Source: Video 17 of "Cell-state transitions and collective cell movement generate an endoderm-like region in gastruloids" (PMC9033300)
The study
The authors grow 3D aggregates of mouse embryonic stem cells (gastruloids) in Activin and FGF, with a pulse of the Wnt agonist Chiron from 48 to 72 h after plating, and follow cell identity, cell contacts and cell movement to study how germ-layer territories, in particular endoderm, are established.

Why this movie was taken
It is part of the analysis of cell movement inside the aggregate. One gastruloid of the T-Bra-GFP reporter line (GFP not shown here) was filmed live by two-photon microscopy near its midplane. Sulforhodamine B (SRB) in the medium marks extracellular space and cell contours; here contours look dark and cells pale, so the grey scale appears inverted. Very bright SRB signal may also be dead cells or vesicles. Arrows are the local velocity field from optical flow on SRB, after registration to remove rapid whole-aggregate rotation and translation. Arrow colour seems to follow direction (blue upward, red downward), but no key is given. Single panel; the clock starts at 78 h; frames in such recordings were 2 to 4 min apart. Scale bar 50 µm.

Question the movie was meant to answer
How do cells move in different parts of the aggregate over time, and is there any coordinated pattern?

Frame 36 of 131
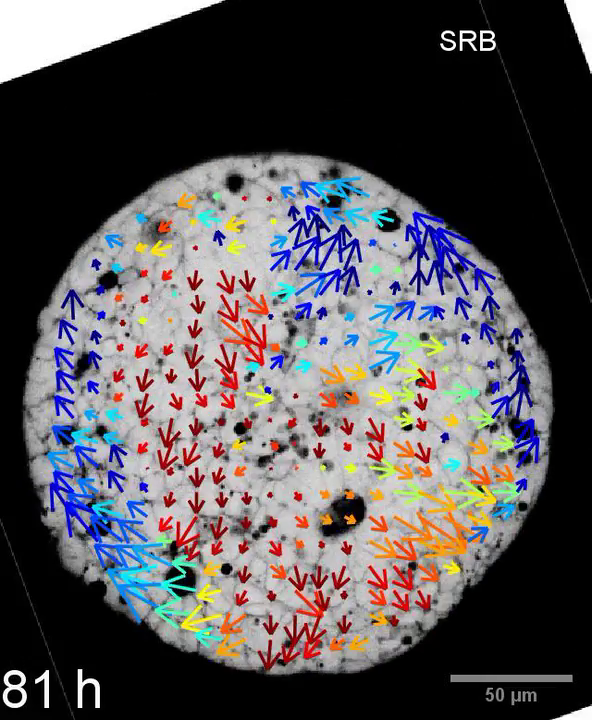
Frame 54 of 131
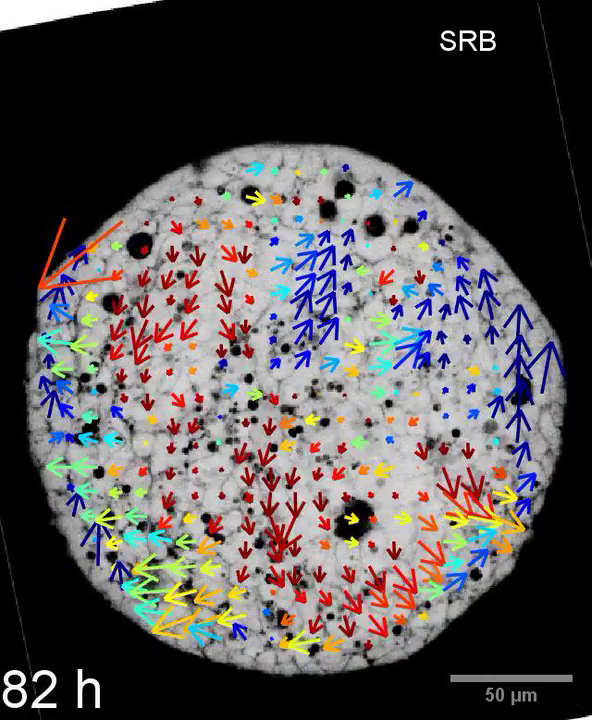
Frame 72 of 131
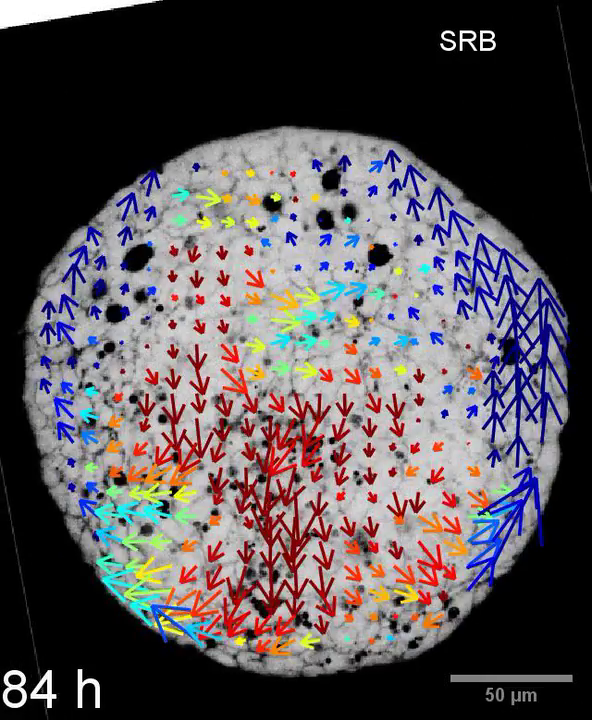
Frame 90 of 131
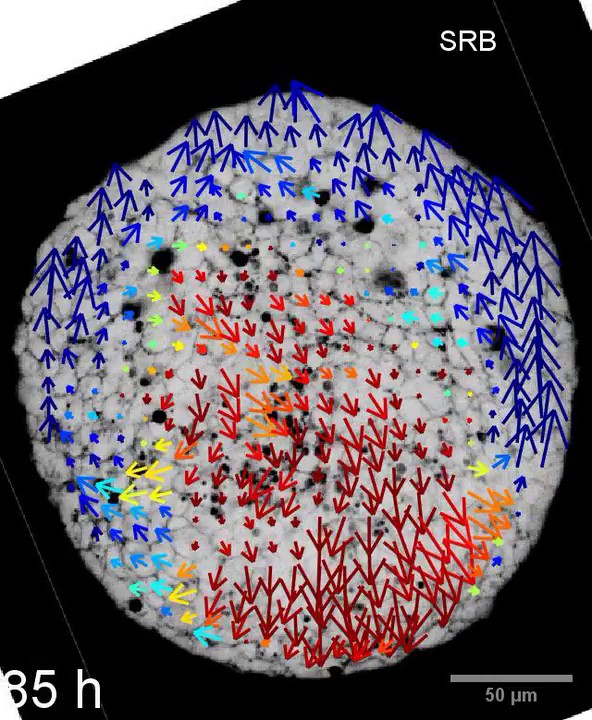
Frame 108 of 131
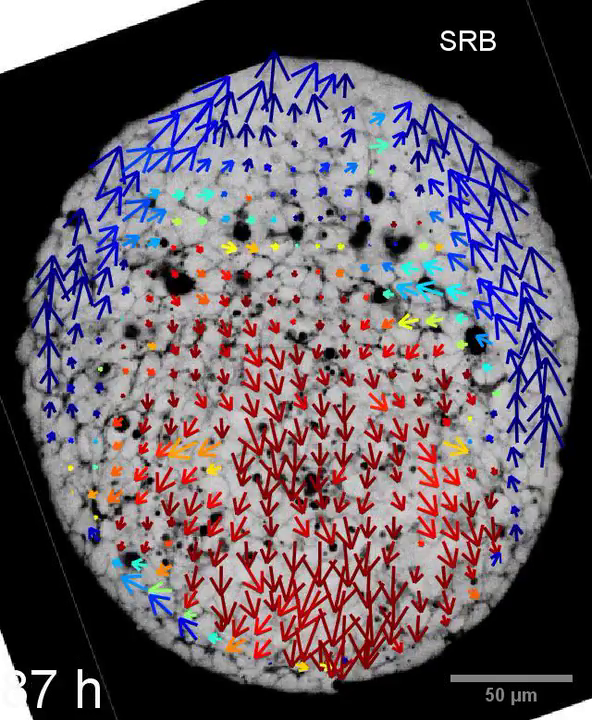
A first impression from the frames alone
Straightened margin facets accompany the surface streams, right flank first and left flank later. Seen: from about frames 48-59 the upper-right outline flattens into a straight facet ending in a blunt corner near the cap, clearest in frames 63-77, while surface cells there climb strongly. The upper-left outline becomes straight to slightly concave in about frames 77-90, beside a bulging left shoulder. The upper-left surface stream then strengthens in frames 96-118 as the shoulder fills. Inference: a straightened margin is what a locally tense surface could produce, so the facets may be a visible clue in favour of tension-driven surface flow, with each flank engaged at a different time. The notes call tension untested and describe the shape without linking it to the timing of each stream.

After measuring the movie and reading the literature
Flat gastruloid edges not shown to track flow
One gastruloid's outline has a long-lived flat stretch on its upper right and a briefer one on its upper left, but the right one exists before the claimed time and fades while cells still stream, and in 0 of 2 gastruloids did flatness map onto fast surface flow, so the shape is not evidence that surface tension drives the flow.

What could not be tested comes first. No movie shows myosin, recoil or force, so tension is untested. No unpulsed two-photon control exists. I did not plant a synthetic link, so the power of my rim-wide test is unknown; two gastruloids could hide a weak link.

A tense surface should be flatter, and surface cells should stream toward it. The first reader saw facets on the right and then the left and tied each to its flank's stream.

The facets exist in one gastruloid, traced in the main movie and in Video 12, captioned as the same recording without arrows. The streams also start right, then left.

The right onset is wrong. That rim is dented in Video 12's first frame and flat in main-movie frames 9-18, though unsteady (0.65-0.99 of a circle's curvature over frames 1-24). It rounds by frames 96-117 while upward arrows there remain dense. Some upward arrows already lie there early, and in Video 12 it flattens further in frames 49-97 while local speed peaks at frame 73; so facet and flow partly overlap, and a clean 'facet before flow' is not claimed. The left facet fits frames 75-93. It forms while the cap rises beside a nearly fixed left shoulder and is lost as the gap fills. That growth causes it is inference.

The proposed link was found in 0 of 2 gastruloids and 0 of 8 epochs: r = -0.29, p = 0.39 here; r = -0.21, p = 0.50 in Video 8. Several numbers lean the first reader's way: most of the correlations here are negative; left flatness leads left speed by 50-60 frames (r to -0.62); detrended zero-lag values are -0.46 and -0.34; and in Video 8 a right flat stretch deepens while its flank streams. None has passed a null, and the right raw correlation has the opposite sign, so I keep tension at about 18%.

One detail is mildly interesting: the right corner moves with its cells' direction, though further, while the left shoulder does not follow its cells. One corner each, one plane.

The paper reports recirculation and whole-aggregate shape change, not local facets, in the text and figures read. The nearest other paper opened, PMC10866519, models gastruloid shapes and cites a preprint on Marangoni-like flows that I could not open.

Conclusion: real, probably ordinary shape relief; onset misdated on the right; tension reading unsupported but not excluded.

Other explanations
1. Locally tense surface pulling the stream (first reader), about 18%. FOR: at uniform pressure a tenser surface is flatter (Young-Laplace, established), and Marangoni flow runs toward higher tension. Whole-rim correlations are mostly of the expected negative sign, though not significant. Left curvature leads left speed by 50-60 distinct frames (raw r = -0.54 and -0.62, no null computed). Detrended zero-lag r is -0.46 right and -0.34 left. In Video 8 a right flat stretch near 110 deg deepens (0.53 to 0.33, frames 478-596) while the right flank streams nearby. AGAINST: 0 of 2 gastruloids with a significant link; right raw correlation is positive at most lags (rounder when faster, 0.37 at zero lag); detrended signs flip between lags; the right facet is lost while its stream runs. Force or myosin data do not exist here.

2. Flow causes shape, about 14%. FOR: right corner and tracked tissue move the same way. AGAINST: corner moves further than tissue (38 against 27 deg); left shoulder moves slightly against local flow; convergence not associated with curvature (p = 0.35-0.81).

3. Registration, arrow or segmentation artefact, under 3%. FOR: repeated frames, arrows over the rim, noisy edge flow. AGAINST: facets visible in arrow-free Video 12; cumulative fitted rotation under 4 deg at the sampled frames.

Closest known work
Nearest opened: PMC9033300 (source): same recirculation and elongation. Left as new: only the local outline description and its negative comparison with flow.
PMC10866519 (opened by keyword passages): measures and models elongating gastruloid shapes by crawling and differential adhesion; higher surface tension gives smaller departures from a circle; notes that others invoke surface-tension heterogeneity. No facet-flow comparison in the passages read.
Not opened: Gsell, Tlili, Merkel and Lenne, 'Marangoni-like tissue flows enhance symmetry breaking of embryonic organoids' (bioRxiv 2023), cited in PMC10866519, by title the closest test of tension-driven flow; my search did not return it, so its contents are unchecked. PMC12621816: abstract opening only, a model of gastruloid symmetry breaking with adhesion or surface tension.

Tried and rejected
Arrow cover was only a proxy, so flow was recomputed from Video 12; the first run timed out. Matching main-movie frames to Video 12 by vesicle pattern failed and was not used. Scale-bar reading in Video 12 failed, so speeds stay in pixels. Lag correlations have no null and flip sign after detrending, so they decide neither way. Video 8 angles beyond 130 deg were excluded for the field edge. Not run: a planted facet-flow link to measure the power of the rim-wide test.

